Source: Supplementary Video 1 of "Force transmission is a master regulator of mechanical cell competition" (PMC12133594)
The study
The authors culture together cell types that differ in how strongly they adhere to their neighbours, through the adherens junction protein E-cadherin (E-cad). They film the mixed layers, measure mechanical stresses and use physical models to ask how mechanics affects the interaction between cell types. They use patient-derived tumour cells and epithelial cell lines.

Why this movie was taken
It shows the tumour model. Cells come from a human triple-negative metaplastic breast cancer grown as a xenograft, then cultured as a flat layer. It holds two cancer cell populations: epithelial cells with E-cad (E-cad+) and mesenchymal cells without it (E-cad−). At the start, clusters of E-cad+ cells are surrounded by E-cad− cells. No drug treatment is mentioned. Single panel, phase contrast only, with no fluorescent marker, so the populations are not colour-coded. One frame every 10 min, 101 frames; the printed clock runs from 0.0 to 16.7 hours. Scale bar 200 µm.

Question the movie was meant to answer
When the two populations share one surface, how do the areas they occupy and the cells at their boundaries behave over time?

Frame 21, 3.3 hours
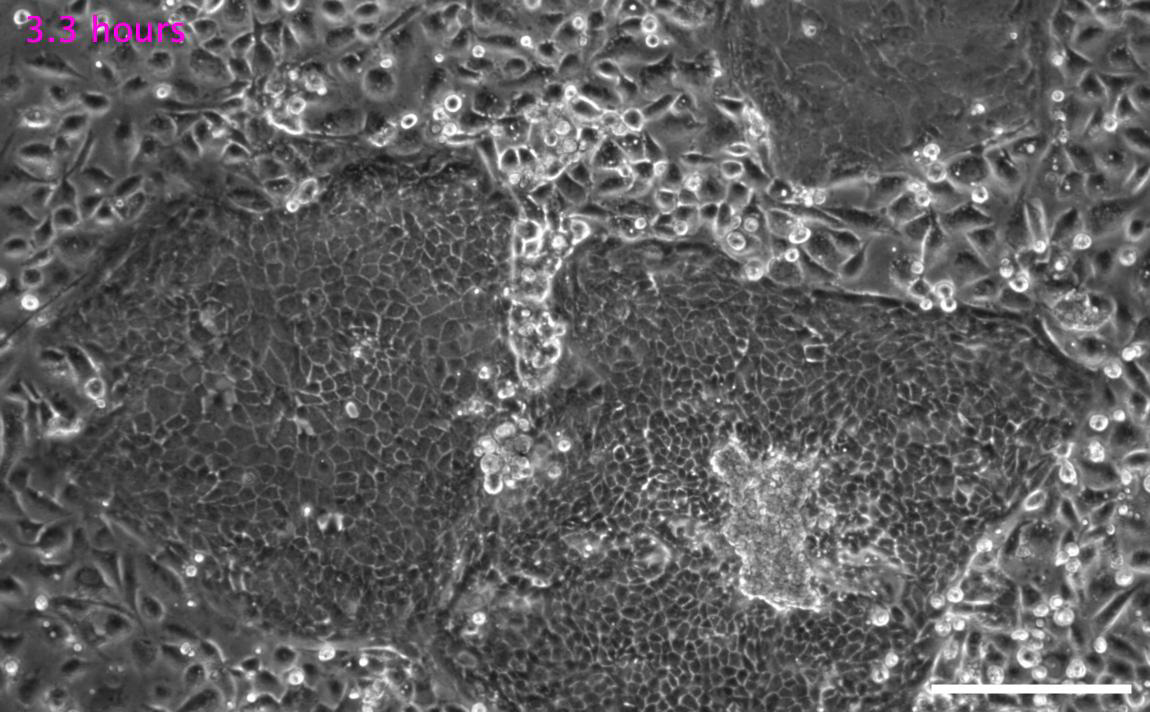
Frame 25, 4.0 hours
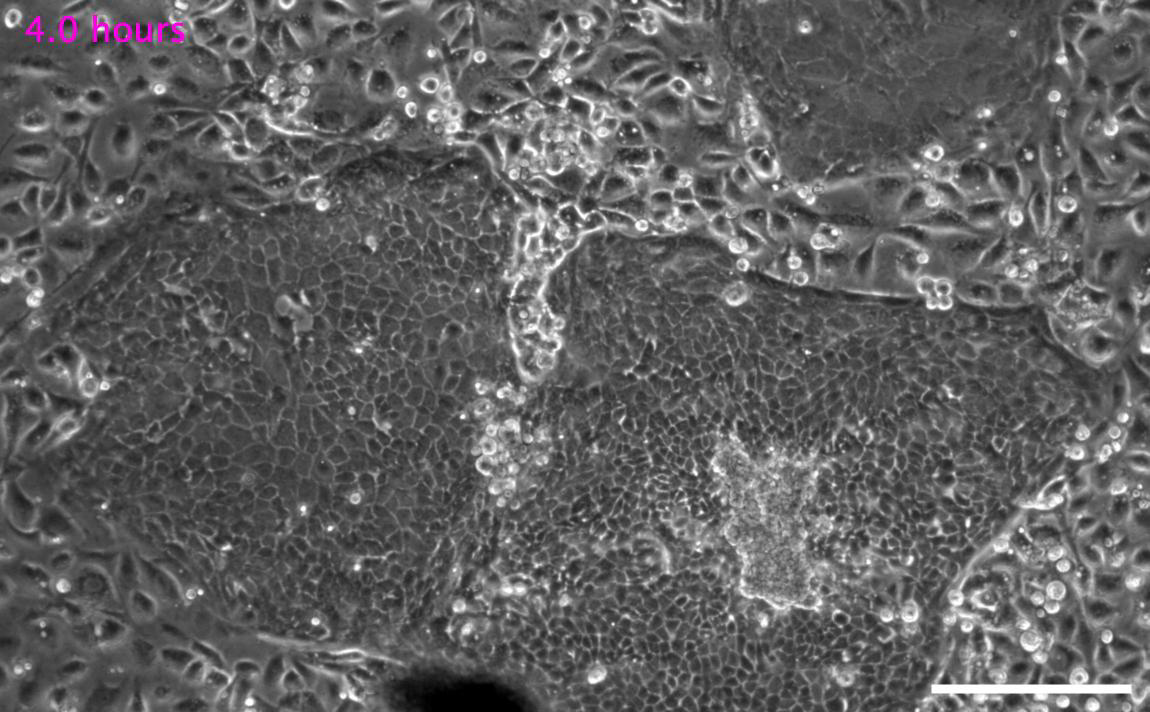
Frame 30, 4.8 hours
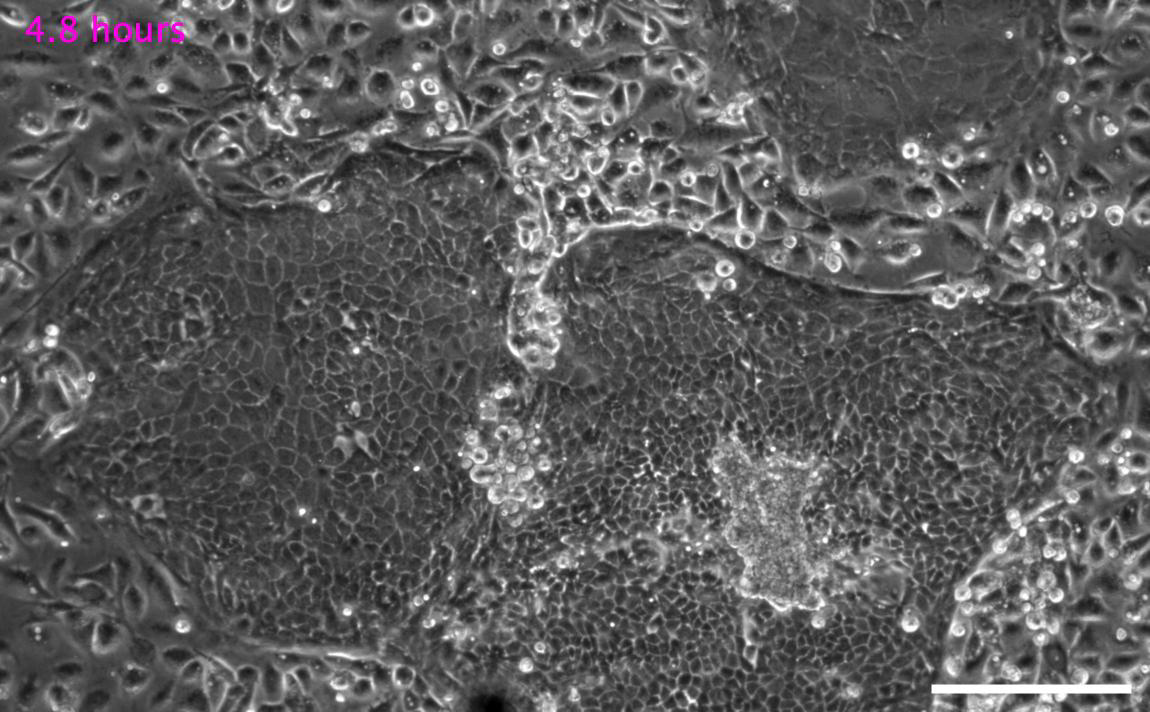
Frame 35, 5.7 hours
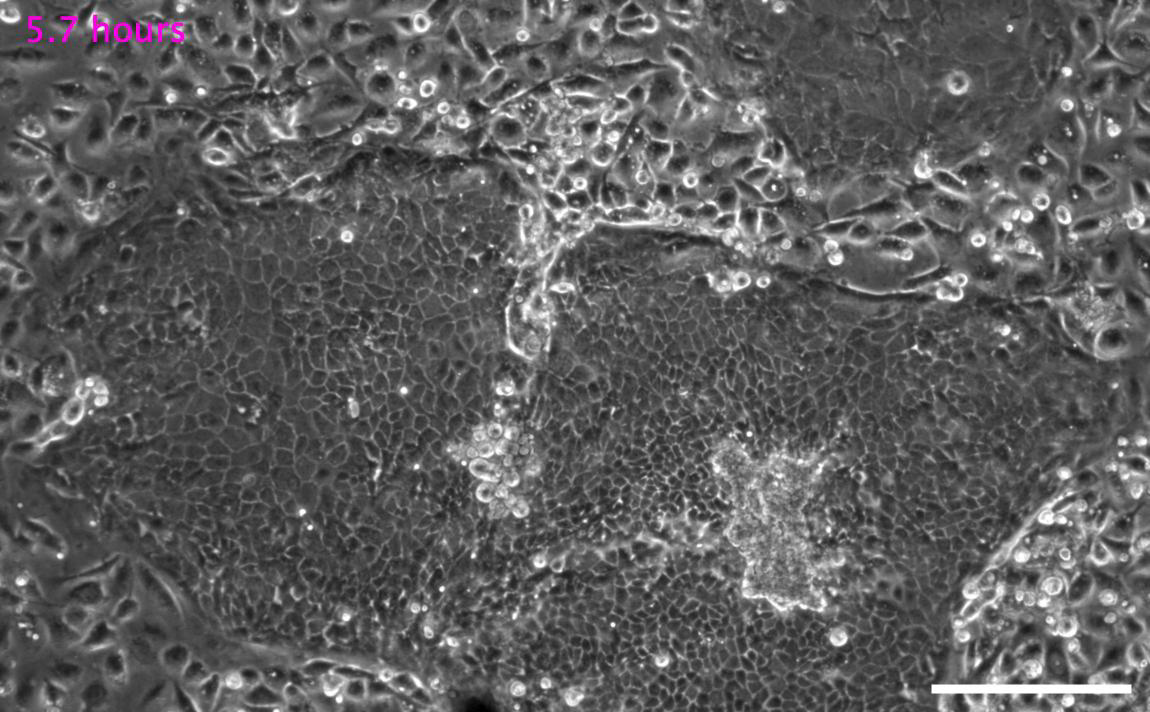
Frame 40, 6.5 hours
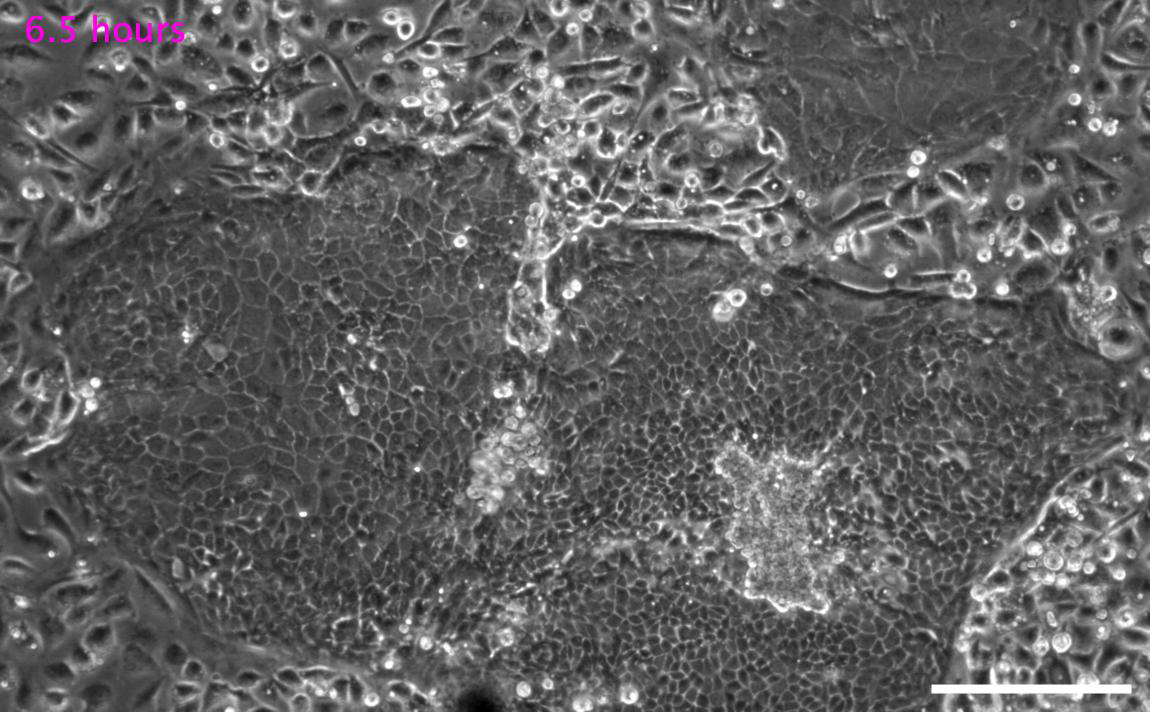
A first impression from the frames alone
Rounded cells at a live border end up on the E-cad+ side and later float free: elimination by being overtaken. Seen: large round cells sit on the border at 2.8-3.3 h. By 4.0 h at least one lies inside the rim over cobblestone, by 4.7-7.0 h a pair or trio sits there, and at 7.2-7.7 h they separate and drift. No hole or gap opens in the sheet. Inference: the sheet spreads beneath cells that have lost grip and leaves them on top, so ground is taken by undercutting, not only by pushing or compressing neighbours. Transient rounding, for example in mitosis, could be the moment when an E-cad- cell is vulnerable. Identity between successive frames is probable but not proven by sampled stills.

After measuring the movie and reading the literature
Rounded border cells slip over the spreading sheet
Five round cells followed at the edges of two spreading tumour-cell islands ended up over the intact sheet, but only one was visibly drawn level with by the edge while it stayed put, at least four made the final step by moving themselves, and a nearby clump of round cells stayed at the moving edge for 8.5 hours, so sliding of the sheet beneath attached cells is not shown.

Side views, a population marker and an adhesion readout would be needed to show that a sheet slides beneath losing cells. This movie has none, so undercutting stays untested. What can be seen is round cells changing sides of a moving border.

That part is real. Viewing every frame, I followed two cells at the reported place. A flattened cell along the rim is replaced at 1.7 h by a round one, A, which stays at the rim until 4.0 h. B is round from about 1 h. The rim moves outward at 6-8 µm/h without stage jumps. By 4.7 h both lie over intact cobblestone. At 7.0 h a third cell, D, joins by jumping the rim, and the trio then separates. A later small cell (E) and one on the neighbouring island (F) also end over the sheet. That makes five of five, but they were chosen because they crossed.

How they crossed does not favour undercutting. Only A was drawn level with by the rim while nearly still, and even A then shifted 23 µm in ten minutes. B moved 20 µm while the rim moved 1 µm. D and F jumped or slid, and E rode beside the rim for about 3 h before moving inward. Between 1.7 and 4.8 h, A's change of side was 24 µm rim and 16 µm own movement, and B's 24 and 25 µm.

Several results count against 'being overtaken' as a rule. A clump of three or four round cells stayed at the same rim for 8.5 h and moved with it. One round cell came back to the border for an hour. None of three other movies gave a tracked repeat. Mitosis is unlikely for A and B, which stayed round for over 2 and 6 h.

The source paper reports removal of E-cad- cells at the interface and circles round cells along an advancing tumour border in Supplementary Fig. 5c; about two circles lie on the E-cad+ side, without comment. Its Fig. 4b shows losers protruding below winners in MDCK cells, the opposite direction. Winners extending beneath losers has been shown with side views for HPV16 E6 keratinocytes (PMC8979454).

My reading, at about 70%, is that loosely held round cells linger at the rim and slip over it. Active undercutting is about 10%. What is left as new is the order of events in five cells.

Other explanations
1. Active undercutting of still-attached cells. For: rim level with A at f23-24, cobblestone beneath it at f25; known with side views in another system (PMC8979454). Against: all five were round beforehand, A for 2.2 h; last steps were own movement; G was carried, not passed; the source's MDCK images show losers protruding BELOW winners (Fig. 4b). Needs side views, which cannot be run here. About 0.1.
2. Pushing: the rim carries round cells before it. For: G for 8.5 h, E for about 3 h. Against: A, B, D and F do cross. Probably acts alongside the main explanation; about 0.1 as the main process.
3. Plain drift of floating cells unrelated to the border. For: B, D and F jump across by themselves, and one round cell returns. Against: A appears at the rim and stays within about 20 px for 2 h. About 0.1.
4. Mitotic rounding: A round at least 2.2 h, B over 6 h, no clear daughters. Below 0.05. No cell-cycle marker.
5. Extruded E-cad+ cells: A and B were on the E-cad- side for many frames. Less certain for the small bodies E and F. Below 0.05 for A and B.
6. Stage drift or splice: excluded.

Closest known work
PMC8979454 (opened in passages): HPV16 E6 keratinocytes extend basally beneath normal keratinocytes and force them off the substrate, in all six side-view reconstructions. Same proposed mechanism, actually shown there; different cells, driver and a stratified 21-day culture. PMC12133594 (opened, source): same movie and border elimination; single-cell crossing not described. PMC7810754 (opened): neighbours' basal lamellipodia seal beneath laser-killed MDCK cells in about 30 min. PMC9257086 (opened): uninfected cells crawl toward, squeeze and extrude infected cells. PMC9276766 (not opened): colliding tissues displacing each other. LEFT AS NEW: only the frame-by-frame order in five tumour-culture cells, round first, then over the rim mostly by own displacement.

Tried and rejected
Automatic ring detection and linking gave 3 inward and 1 outward crossings, but its border bends around bright cells inside the rim and it missed A and B, so no rate is given. The first border trace dipped around A and was replaced by flanking stretches. The left-flank rim estimate for cell E fell on cobblestone in most frames, so no rim/own split is given for E; only its position is used. The E-cad+ texture mask was broken by round cells. Video 3's density test was too weak to count. Videos 2 and 7 were judged by eye.

